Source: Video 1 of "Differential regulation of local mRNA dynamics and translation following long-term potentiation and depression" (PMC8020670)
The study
The authors use molecular beacons to track three endogenous mRNAs (Camk2a, β-actin, Psd95) in live cultured rat hippocampal neurons, at rest and after drug treatments or induced synaptic plasticity, and use other methods to follow synthesis of the encoded proteins.

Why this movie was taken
It is the basic example for the Camk2a beacon, with no stimulation mentioned. The beacon is an oligonucleotide carrying ATTO647N and a quencher; it fluoresces when bound to its target mRNA. Single-channel epifluorescence, one panel, apparently shown with inverted contrast (signal dark). Nothing is labelled in the frames. The methods give one frame per second for up to 20 min, with a field 133 µm wide (about 0.13 µm per pixel at 1024 pixels). No clock or scale bar is visible in the two frames supplied. The file repeats frames (about 401 distinct of 1201), so the exact interval and duration shown are unsure.

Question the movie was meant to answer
Where does the Camk2a beacon signal appear in a live neuron, what does it look like, and how does it behave over time?

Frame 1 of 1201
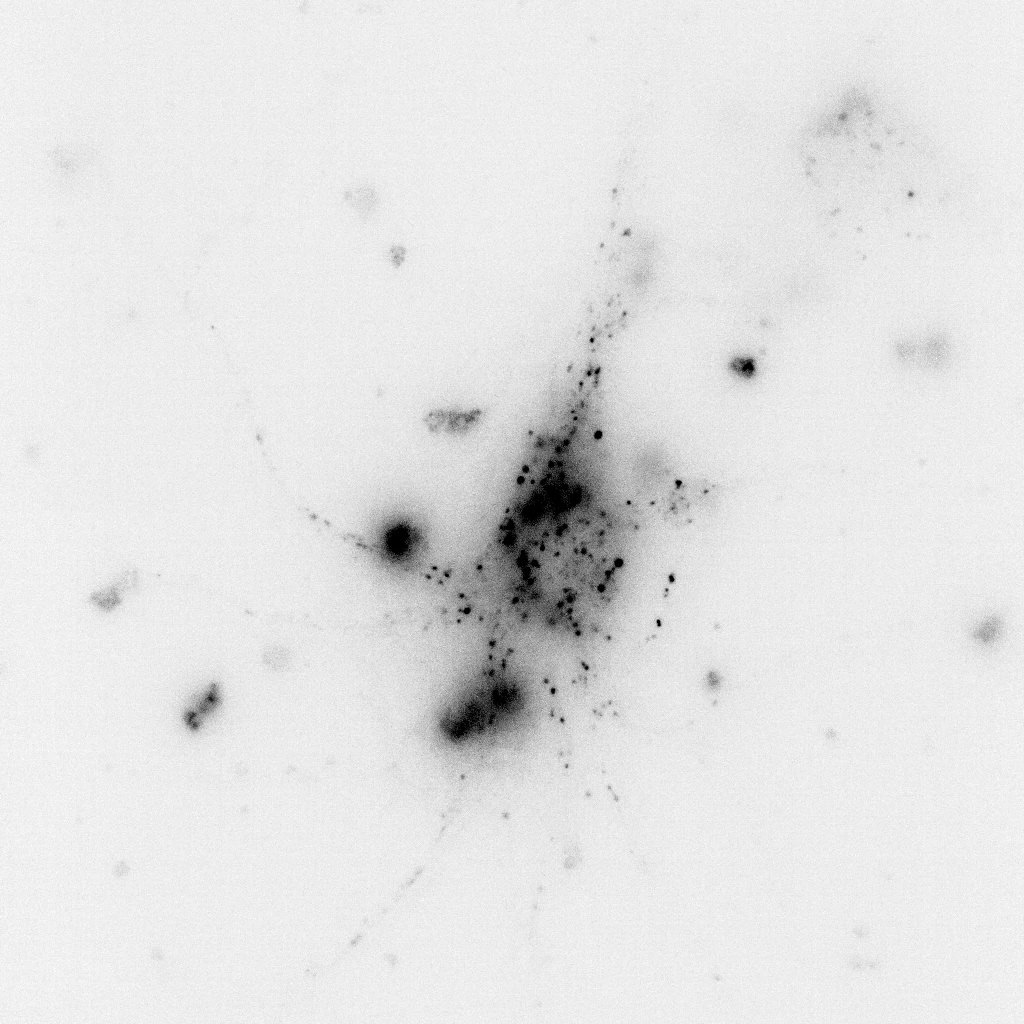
The neuron is holding Camk2a mRNA, the message for the α subunit of the plasticity kinase CaMKII, both in its cell body and out along its processes. In other work this transcript is packaged with RNA-binding proteins into granules, carried by kinesin and dynein along microtubules, and translated near synapses, so a distant dendrite can make kinase locally. The beacon should fluoresce when target mRNA opens its hairpin and separates ATTO647N from the quencher; the movie asks where these granules lie and whether they wait, jitter or travel in an unstimulated cell.

Beacon puncta crowd the soma over a diffuse haze and continue in file along a thick tapering process, probably the main dendrite, for roughly 30 µm. Sparser, fainter puncta string along thinner processes, some reaching about 50 µm from the soma, as expected if granules are exported from the cell body. The differing brightness may reflect mRNA copies per granule, focus, or beacon trapped and degraded in endosomes or lysosomes, especially in the largest somatic spots. The big blurred masses beside the soma and the isolated clumps are probably debris or out-of-focus material rather than granules. A neighbouring cell carries fewer, weaker puncta, perhaps from lower expression or beacon uptake. One frame cannot yet reveal movement.

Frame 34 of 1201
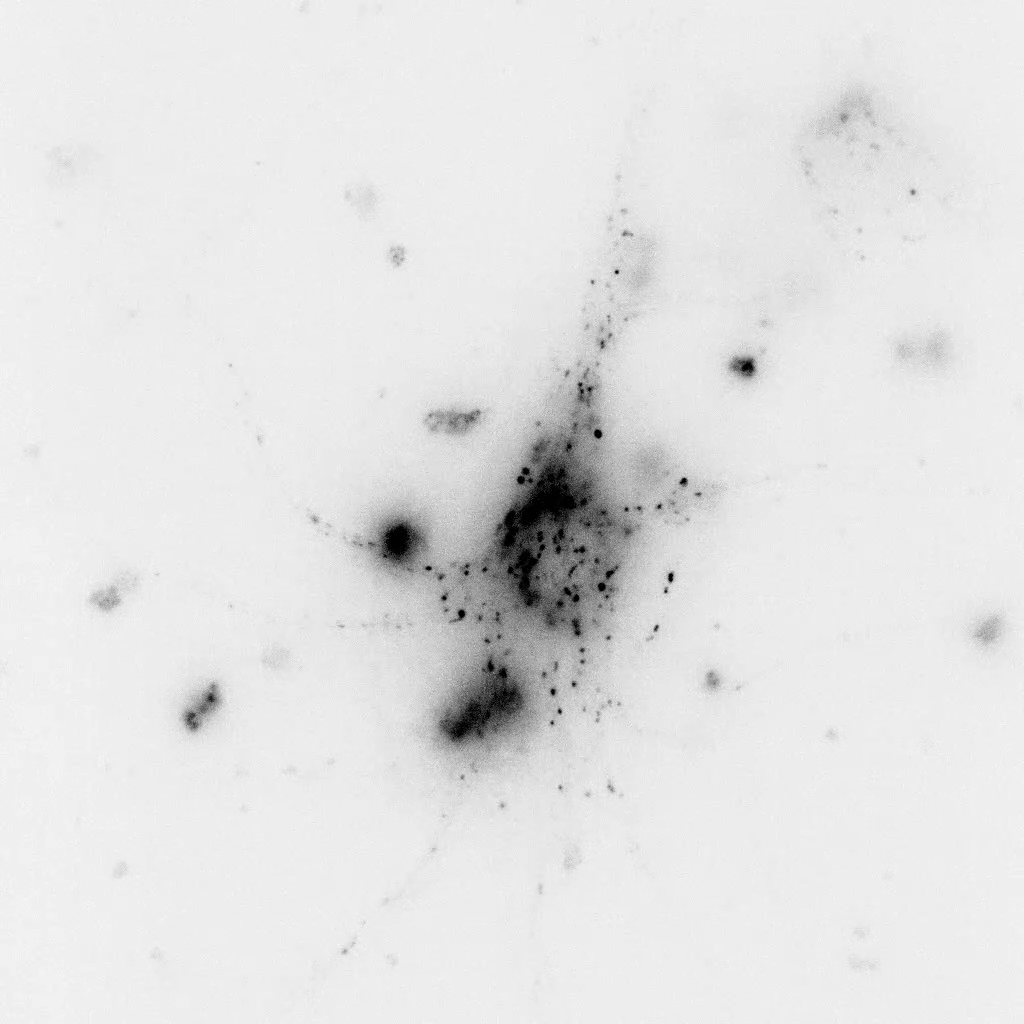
The neuron keeps redistributing its Camk2a granules at rest, and one of them already makes a run that can be followed. In the main dendrite, a bright punctum waits for about half the interval, then travels some 8–9 µm away from the soma and is still moving at the end, while neighbours in the same stretch stay behind. A pause followed by a straight run in file along the dendrite fits a motor engaging microtubules, probably kinesin, though microtubule polarity is mixed in dendrites. Most other puncta are too alike to match, so no net flow is established. The isolated clumps hold their places, so this is not stage drift, and those clumps are more likely debris.

Mobility is uneven. One large round spot at the dendrite's base and a close pair at the soma edge barely move, probably because they are anchored, or are lysosomes holding beacon. Another large spot at the opposite edge stays put at first, then creeps about 4 µm into the process there and is lost, so even large spots can be carried. In a side process, puncta shift along a short row. Several somatic puncta look elongated, perhaps from movement during exposure.

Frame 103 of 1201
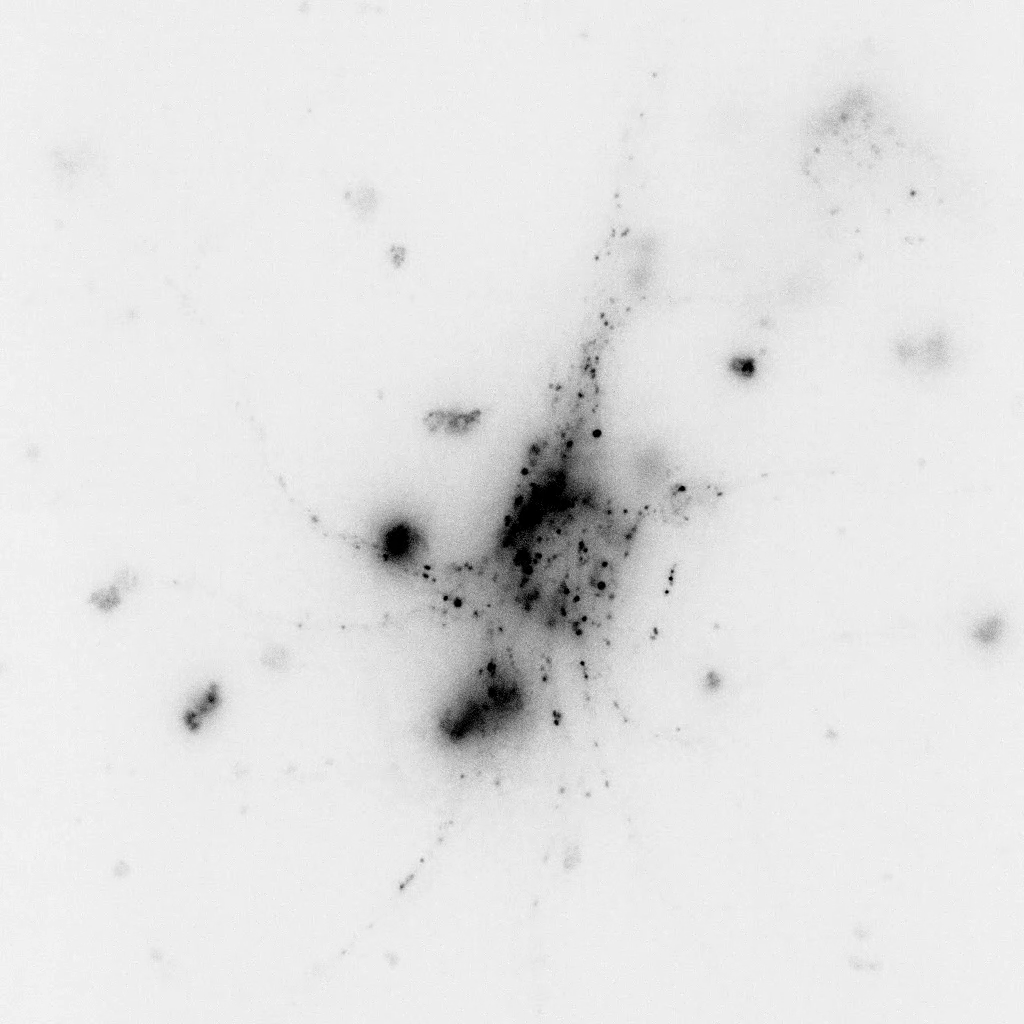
The neuron draws one Camk2a granule back toward the soma while most others pause or shuffle locally. In the long thin process below the soma, a punctum leaves a parked group far out in the second half of the interval and moves about 10 µm closer to the cell body, passing steadily through the intermediate positions before it slows. Its former neighbours stay where they were, so this is one granule travelling, not a replacement, and dynein is the likely motor. Note that this is the opposite direction to the run in the main dendrite before it, so both directions operate in the resting cell.

The dense somatic accumulation keeps its place, with no overall drain from the soma or filling of the dendrites. The large spots at the dendrite's base and lower in the soma still hardly move, which fits tethering or beacon held in lysosomes.

Pausing can be temporary. The close pair I called nearly immobile is now a single spot, so at least one member moved, merged or left focus. In the process beside the soma, another large spot shifts by roughly 1–2 µm early on, then stays put, probably a short motor-driven step followed by docking.

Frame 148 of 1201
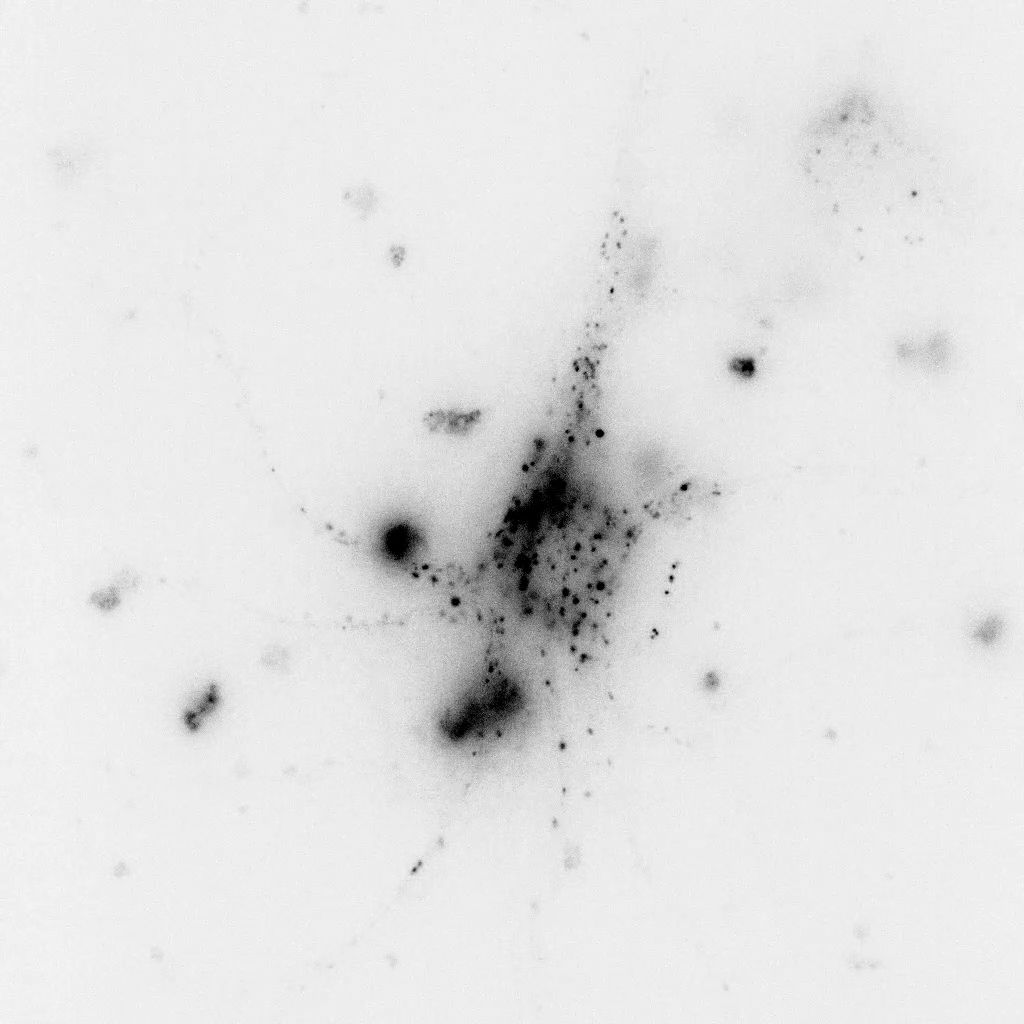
The neuron keeps Camk2a granules moving in some processes and parked in others, so mobility looks locally controlled rather than set by one cell-wide flow. In the long thin process below the soma, the leading spot moves another 3–4 µm toward the cell body early, then lingers and slips back about 1 µm, which suits a brief dynein-driven step rather than sustained inward transport.

Beneath the soma, two neighbouring processes carry granules in opposite directions. In one, a prominent spot holds its position through most of the interval, then steps about 3–4 µm outward right at the end, probably kinesin-driven. In the next, a fainter granule moves about 7 µm inward in stages and parks, probably by dynein. The thin process to the side of the soma gains a clearer row of faint puncta, through arrival or better focus.

The main dendrite regroups its puncta into two clusters, perhaps at shared pausing sites. The three-spot row beside the soma only spreads slightly, and the large spots at the dendrite's base and lower soma remain, strengthening the case for tethering or lysosomal beacon.

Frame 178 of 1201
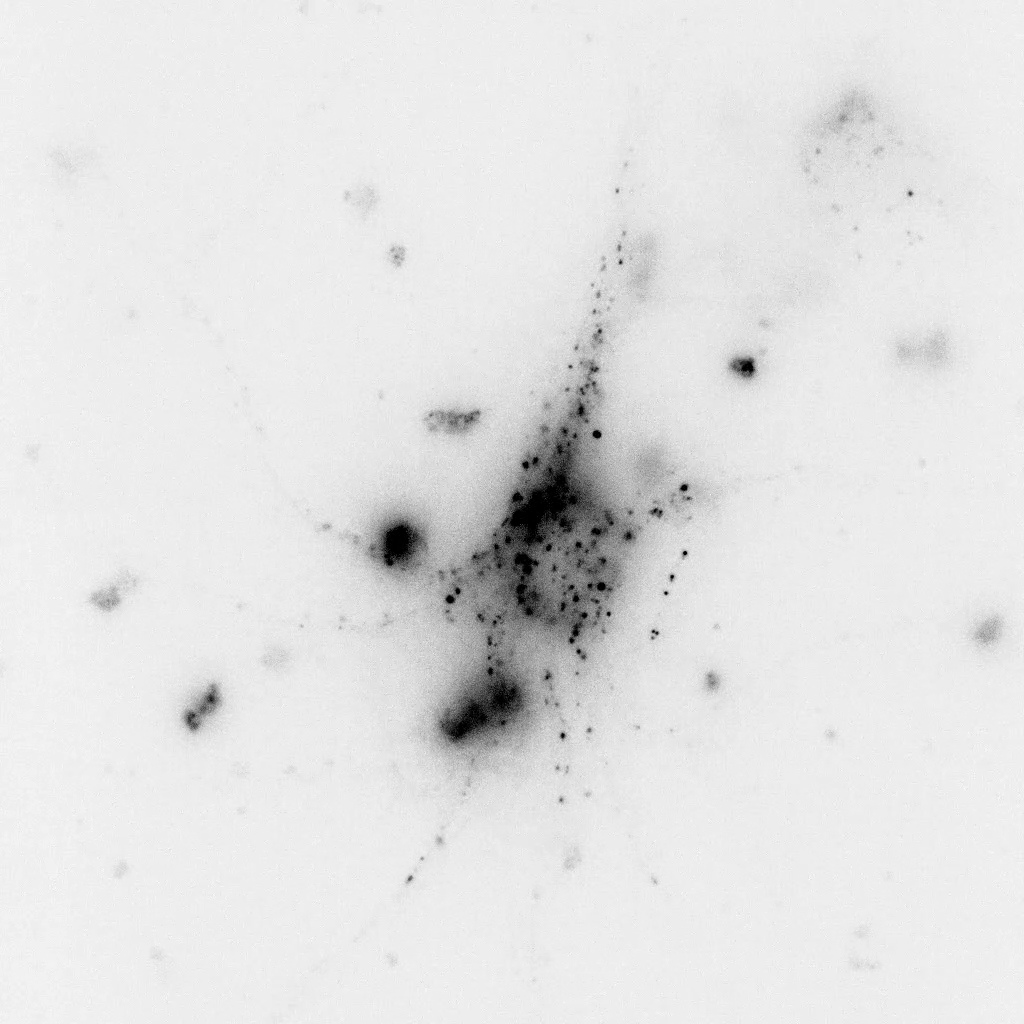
The neuron is dispatching Camk2a granules one by one rather than shifting them as a group. In the main dendrite, one bright granule first moves about 5 µm toward the soma, waits through the middle of the interval, then reverses and runs about 9 µm outward by the end. A reversal after a pause suits a cargo that carries both dynein and kinesin. In the three-spot row beside the soma, one end spot steps 2–3 µm away and then stops, while the other two hold still. A short motor run followed by recapture is likely, with engagement decided granule by granule. The origin of that process is unclear, so I cannot call the step outward or inward.

The main dendrite's two clusters have dispersed into a looser file reaching several micrometres farther out, so my shared pausing sites were transient at best. In the long process below the soma, the leading spot is now just over 1 µm farther from the cell body, opposite to its earlier shift; this too suits bidirectional motor activity. Beneath the soma, puncta form a more continuous file, perhaps through export from the soma. The large spots at the dendrite's base and lower soma remain parked.

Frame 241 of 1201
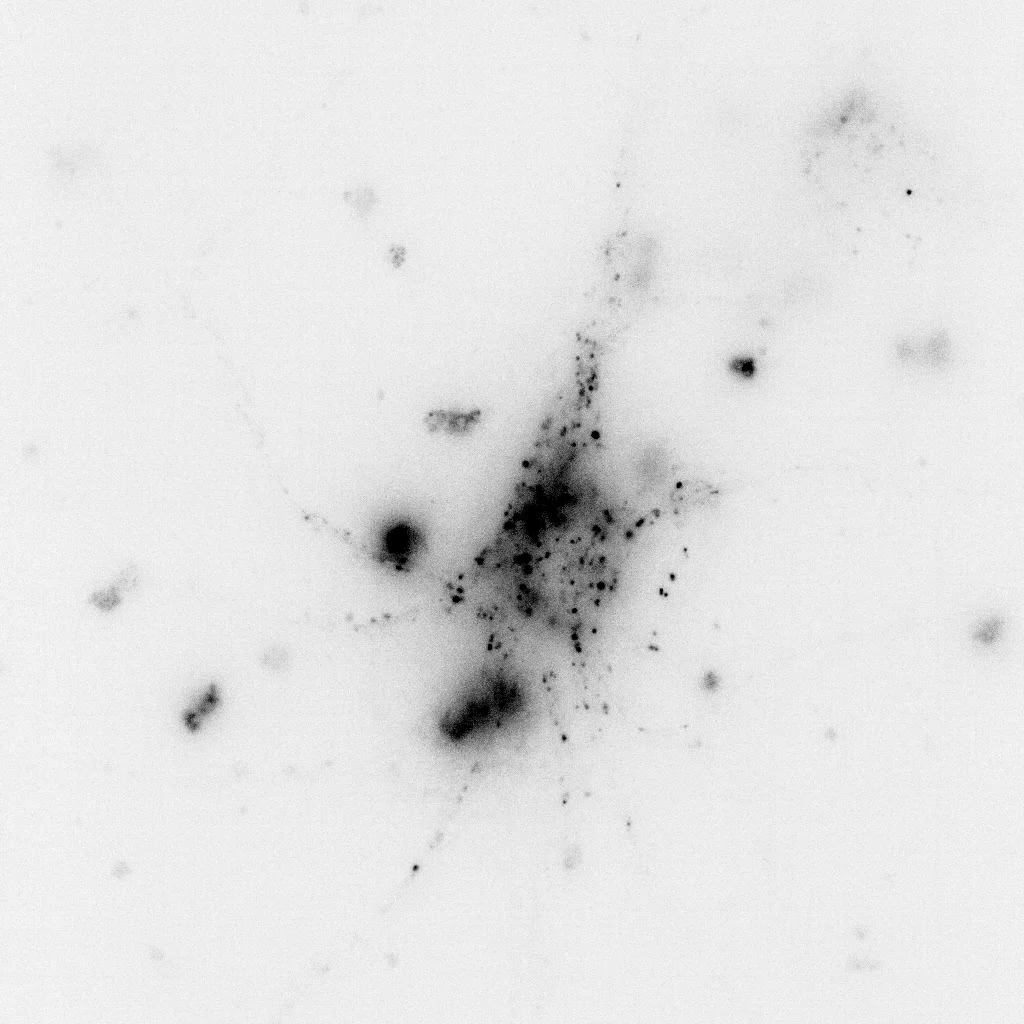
The neuron releases one Camk2a granule from its place in a row and has it recaptured farther along. In the row beside the soma, one member of the lower pair leaves, passes through intermediate positions along the process, and docks next to the third spot by mid-interval. This covers roughly 5 µm, then stops, while its new neighbours hardly move. The straight path and abrupt arrest suit motor transport followed by tethering, perhaps at a site that already retains a granule. It supports my granule-by-granule view, though the direction relative to the soma remains unknown.

In the main dendrite, the bright granule that had run outward comes back about 12 µm toward the soma, in steps separated by pauses. This undoes its outward run and adds to a dense proximal group, with fewer, fainter puncta beyond; inward movement of others or loss of focus could explain the rest. In the long process below the soma, the leading spot stays put, then shifts 1.5–2.5 µm back toward the cell body late on, another reversal that favours bidirectional motor activity over steady flow. The large spots at the dendrite's base and lower soma remain parked.

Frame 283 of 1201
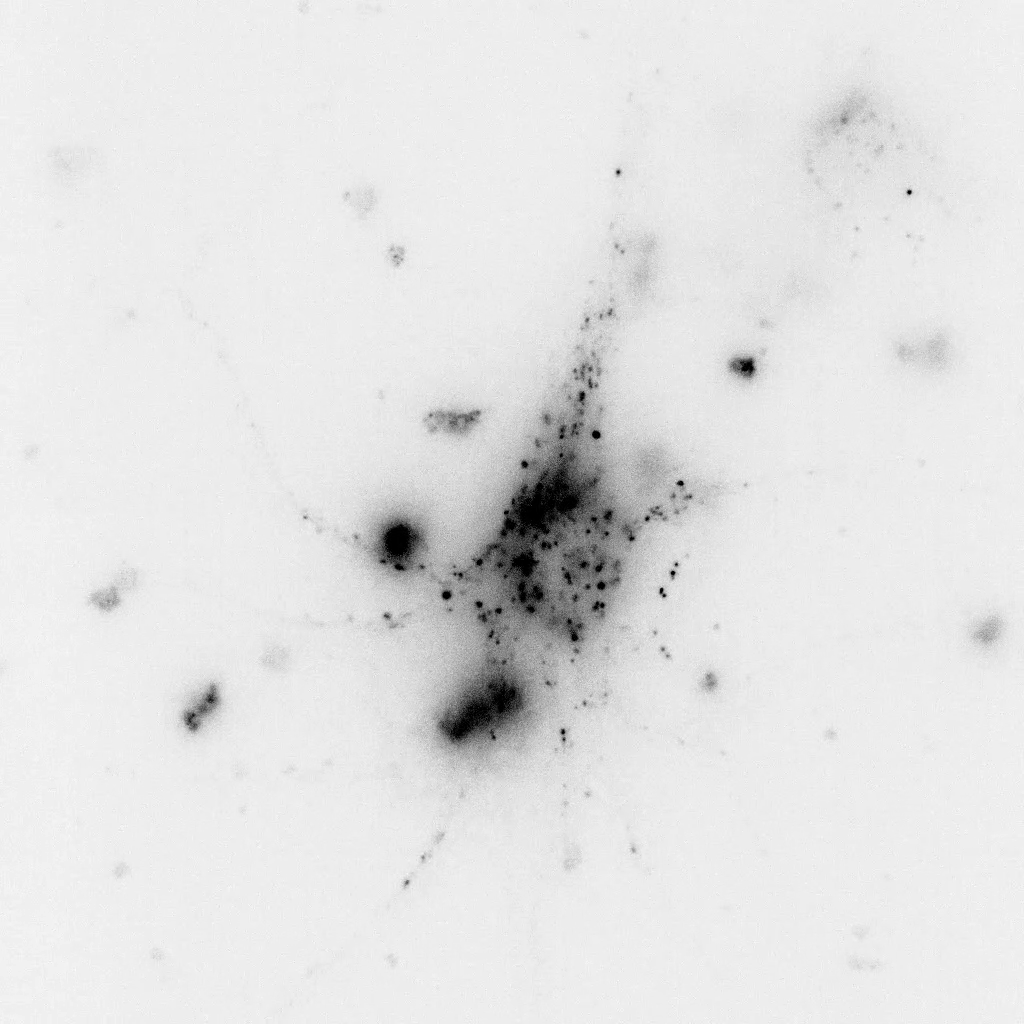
The neuron reverses some of its Camk2a granules, so a step in one direction does not commit a granule to that direction. In the row beside the soma, the far end spot holds still at first, then moves about 2 µm back toward its neighbours and stops. This is probably the same spot that stepped away earlier. In the long process below the soma, the leading spot likewise waits, then ends about 2 µm farther out. If it is one granule, this undoes its last inward shift, as expected when kinesin and dynein take turns on a shared cargo, although tethering to a mobile organelle could look similar.

At the side of the soma near the round mass, a large spot edges about 1 µm outward early and then parks, while puncta form a file linking it to the soma, perhaps on common microtubules. The main dendrite's dense proximal group has loosened, with puncta reappearing farther out, so that grouping was transient too. The large spots at the dendrite's base and lower soma remain fixed.

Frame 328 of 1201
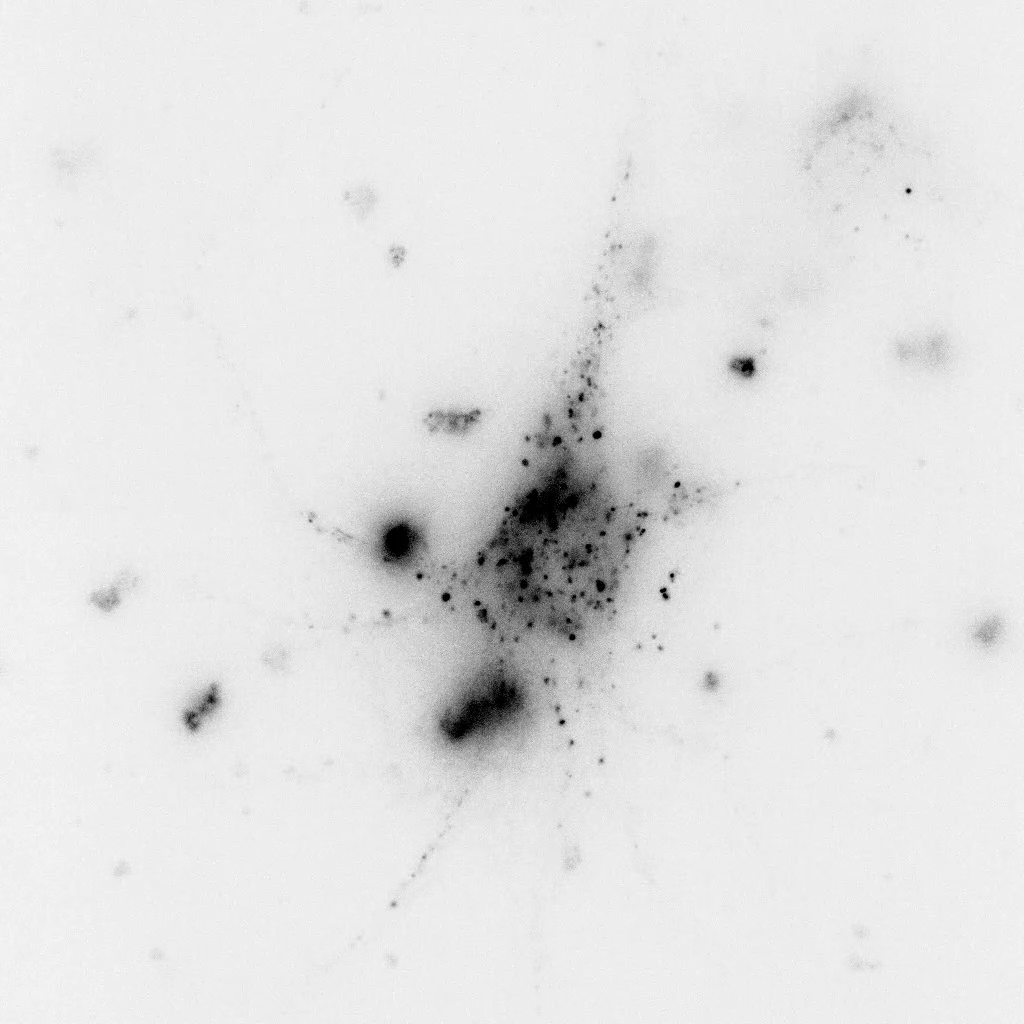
The neuron now sends Camk2a granules in opposite directions along separate processes, and the longest movement is inward. Beneath the soma, a granule lying far out in a thin process waits, then runs about 13 µm toward the cell body in the second half of the interval and stops. The distal spot that ends up below the soma therefore arrived from the periphery, probably on dynein. In the long process, the leading spot moves about 3–4 µm farther from the cell body early on, then mostly lingers, which suits a kinesin-driven step ending in a pause. Far out on the main dendrite, a prominent solitary spot waits through about half the interval, then moves about 4 µm closer to the soma, slips partly back and comes in again, so direction is set locally and can flip within one granule.

The row beside the soma also changes. Its far end spot, which had begun to return, slides past its nearest neighbour without stopping and joins the pair at the next site, which then holds three. The neighbour keeps its place, so passing another granule does not force capture. The file linking the soma to the spot near the round mass has thinned, so that arrangement was temporary. The large parked spots barely change.

